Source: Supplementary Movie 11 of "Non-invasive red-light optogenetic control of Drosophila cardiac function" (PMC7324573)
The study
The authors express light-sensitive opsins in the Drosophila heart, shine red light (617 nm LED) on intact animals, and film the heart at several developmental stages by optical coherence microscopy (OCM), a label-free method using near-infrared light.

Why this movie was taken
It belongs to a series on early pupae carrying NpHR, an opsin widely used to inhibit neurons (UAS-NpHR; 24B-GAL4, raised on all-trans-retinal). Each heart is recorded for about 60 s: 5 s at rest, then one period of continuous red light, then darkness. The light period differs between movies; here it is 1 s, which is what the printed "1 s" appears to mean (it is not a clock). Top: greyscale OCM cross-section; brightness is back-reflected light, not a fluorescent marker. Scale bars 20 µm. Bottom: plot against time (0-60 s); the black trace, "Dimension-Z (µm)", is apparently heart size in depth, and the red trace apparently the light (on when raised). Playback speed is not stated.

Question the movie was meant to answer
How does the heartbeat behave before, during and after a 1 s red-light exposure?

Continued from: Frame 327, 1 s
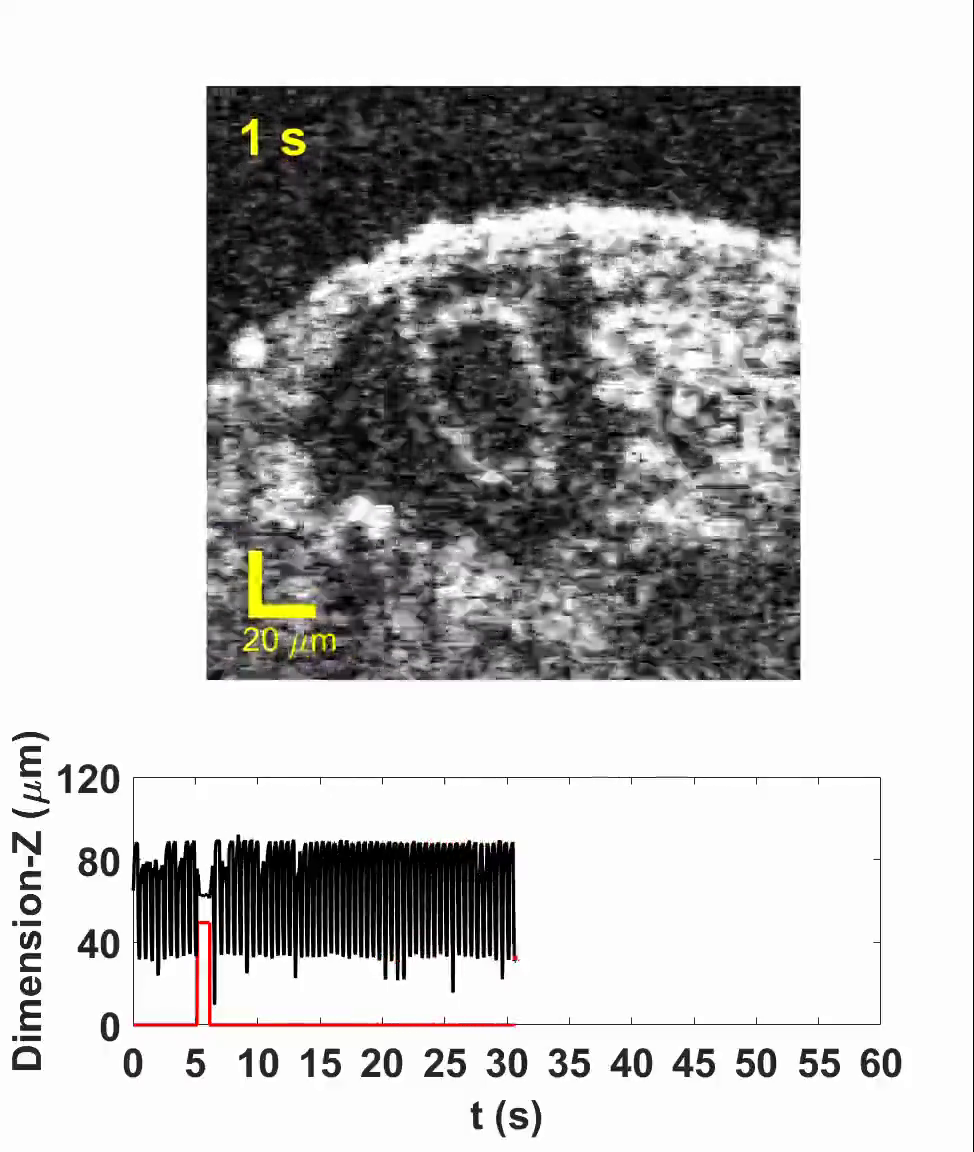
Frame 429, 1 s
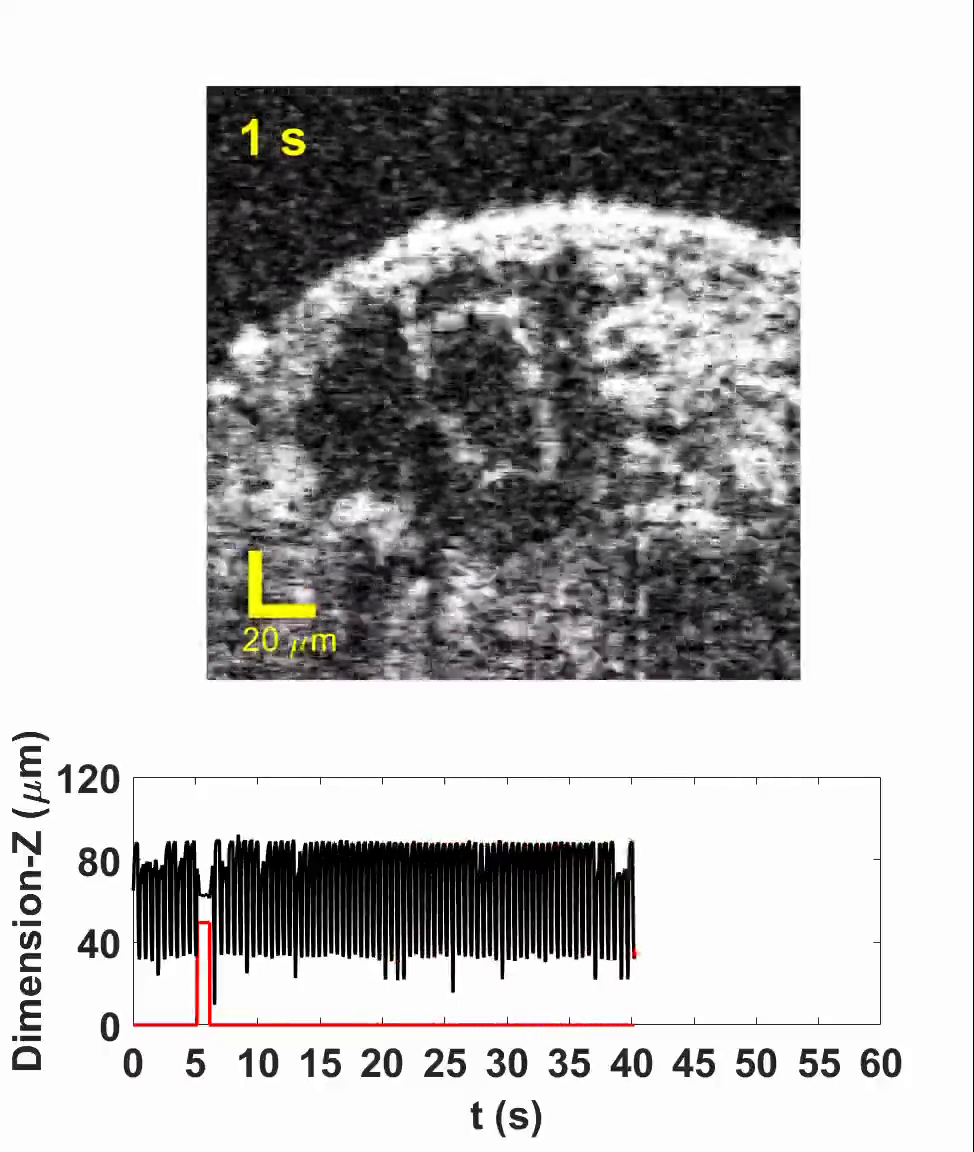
The heart keeps beating at about two per second through another ten dark seconds, now 34 s after light-off, but its filling becomes uneven again. Peaks stay near 88 µm until about 37 s. A shallow filling then appears, followed near 39 s by a short run reaching only 70-75 µm before a full one returns. Small shifts in pacemaker timing or venous return could explain this. Because similar shallow beats preceded the light, my suggestion that filling became steadier now looks like natural variation and not an effect of NpHR.

Each stroke is abrupt: the heart closes and reopens within roughly 0.1-0.15 s each way and holds wide for about 0.2 s between. That fits synchronous firing along the circular myofibrils and quick elastic recoil.

At end-systole the lumen is again about 45 µm deep by the scale bar, not the plotted 34 µm, so the true squeeze may be closer to half.

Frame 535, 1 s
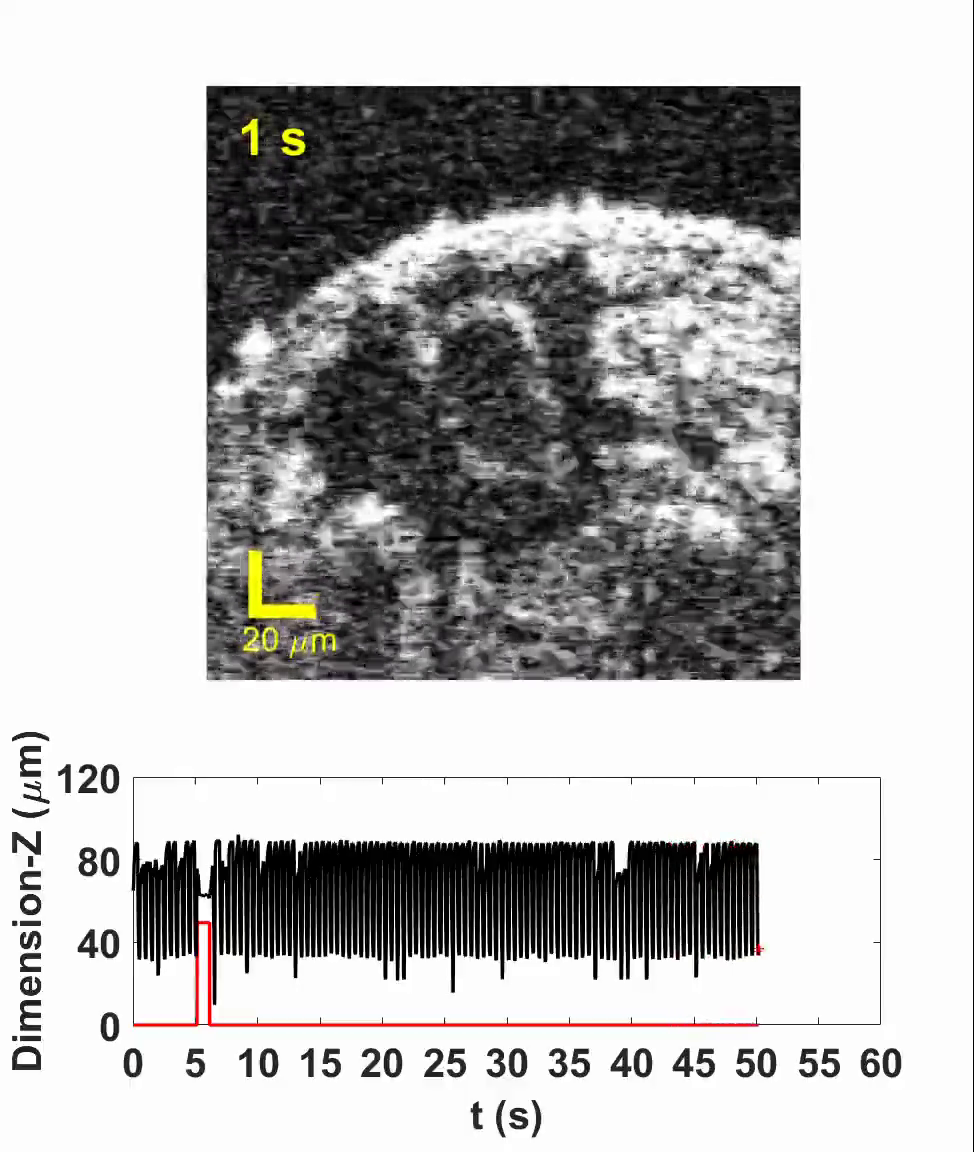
The heart keeps pumping at about two beats per second through another ten dark seconds, and no late pause has appeared 44 s after the pulse. After the short run of shallow beats near 39 s it returns to filling to about 88 µm. It underfills briefly again near 45-46 s, then recovers within a few beats. Such lapses were present before the light, so they probably reflect variation in pacemaker timing or venous return, not a lingering effect of NpHR.

The deep trough near 45 s comes first: the tube starts from a full diastole, closes further than usual, and only then fills poorly. The same order held near 13 and 37 s, so underfilling did not cause those deep strokes; a deeper emptying may instead have left more to refill. Only the two deep strokes near 39 s began from a small tube. Others, including those near 26 and 41 s, sit among full beats and could be tracking errors.

The cardiomyocytes are now near full contraction, with the compact ring again surrounded by pericardial space. The stroke resembles that of ten seconds ago, giving no sign of fatigue or lost contractility.

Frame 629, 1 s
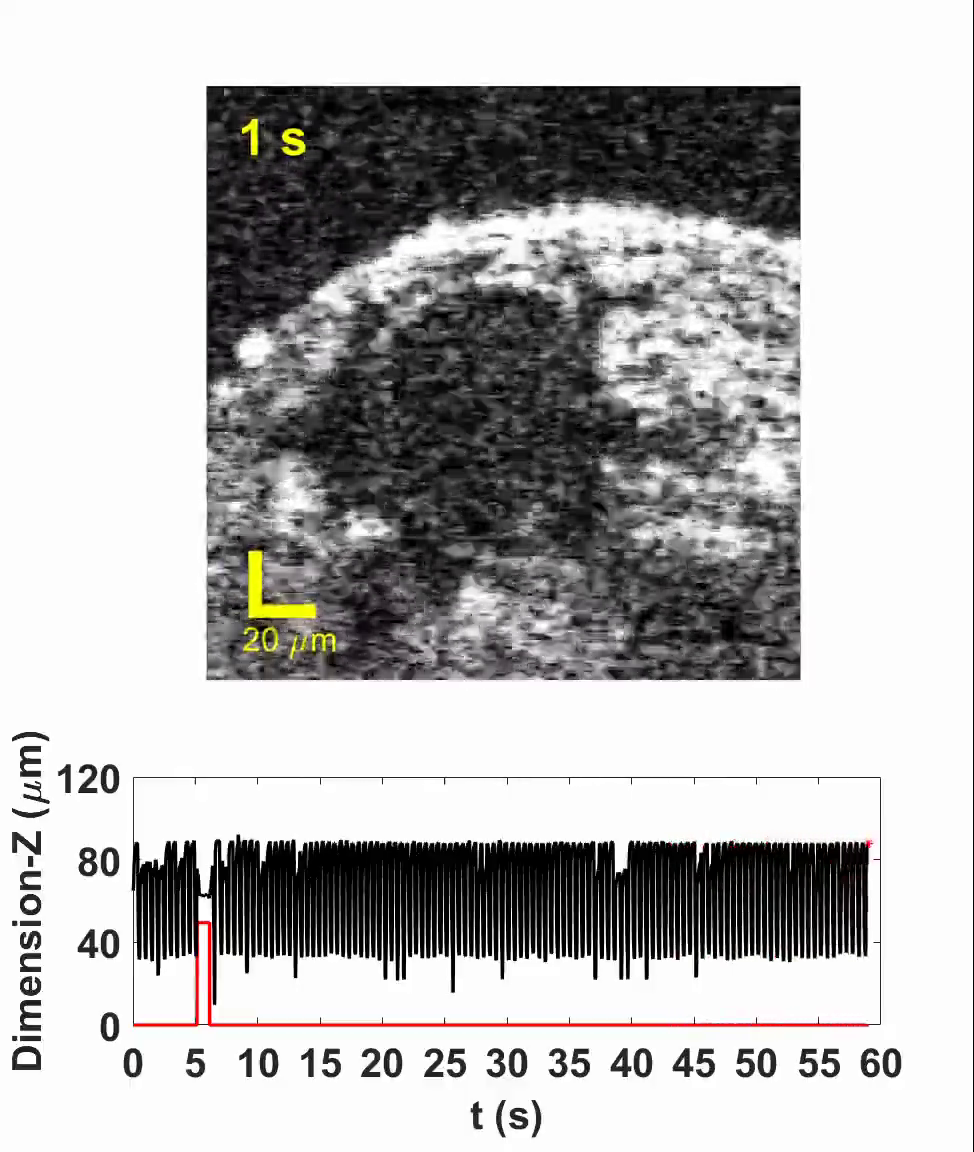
The heart ends the recording still beating at about two per second, 53 s after the light pulse, with no late pause or slowing. Most beats fill to about 88 µm and empty to about 33 µm. Diastole is slightly uneven near 53, 55 and 57 s, but no more so than before the light. One second of NpHR activation therefore produced a brief arrest that was fully reversible over this minute, as expected if chloride pumping only held cardiomyocytes below threshold while pacemaker and contractile machinery stayed intact.

The cardiomyocytes are now relaxed and the tube is full, filling most of the pericardial space and lying against the cuticle and fat body. Tissue beside it sits about 3-4 µm deeper than at end-systole and tissue beneath it about 7 µm deeper, so the filling heart probably pushes its neighbours inward while the stiffer cuticle holds.

The heart also becomes nearly twice as wide, so depth alone misses much of the stroke. Without a light-only control, the opsin's role remains an inference.

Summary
The pupal heart is a tube of cardiomyocytes that, in Drosophila, generates its own rhythm. Contraction expels hemolymph along the tube; relaxation, elastic recoil and probably the alary muscles reopen it. At rest (0-5 s) it beat about twice per second, with plotted depth swinging between roughly 33 µm and 75-88 µm. During the light pulse, from about 5.1 to 6.2 s, beating stopped and depth held near 63 µm. The arrested heart was a relaxed, open chamber, as wide as in diastole but flattened by a lifted ventral wall. The fat body beside it drew away from the cuticle during the light and returned within about 1.3 s of darkness. The arrest fits NpHR pumping chloride into the cardiomyocytes and keeping them below firing threshold, although voltage was not measured. After light-off the tube first deepened to about 77 µm, then contracted within 0.3-0.4 s, and it beat at about two per second until the recording ended near 59 s. Brief underfilling recurred near 10, 13, 37-39 and 45 s but resembled beats before the light.

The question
The heart beats about twice per second before light, pauses for essentially the whole 1 s exposure, and restarts within half a second of darkness. It returns at once to its resting rate (about 1.9 per second over the first few beats, then 2.0) and shows no later arrest or sustained slowing over about 53 s. The trace and the cross-sections during the light agree, so the movie answers the timing clearly. It answers the mechanism only partly. The pause spans about two expected beats in one animal, though its match to the light makes coincidence unlikely. There is no opsin-free or retinal-free control here; in larvae carrying a related pump under the same driver, light stopped the heart and undriven parental lines showed no change in heart rate (PMC6789470).

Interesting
Light relaxes more than the heart. The tube flattens, the fat body shifts while the cuticle stays still, and the tube deepens again before its first beat. The paper's 2 s and 10 s recordings show the same deepening before the first beat, and the 10 s one shows a similar fat-body shift. The 24B driver also reaches body-wall muscle, so lost tone there, or in the alary muscles, may set the arrested shape. I am confident of the movements but not their cause. Restricting NpHR to cardiomyocytes, or severing alary muscles, could separate these.

Several strokes plot deeper than usual. Near 13, 37 and 45 s the deep stroke starts from a full tube and the poor filling follows it, so underfilling is not the cause there. Others occur among full beats and may be tracking errors. The deepest, 10 µm, is the first after the arrest; the 2 s recording also has deep recovery strokes, so a rebound remains possible. Manual wall tracing would test this.

The heart changes strongly in width, and depth understates its stroke. The trace follows the cross-section closely in time, but its first point, 65 µm, does not match the contracted ring at time zero. Plotted troughs near 33 µm also fall below the roughly 40-45 µm lumen depth seen by the scale bar, so the two-thirds squeeze is probably nearer one half. Area segmentation of raw images would settle it.

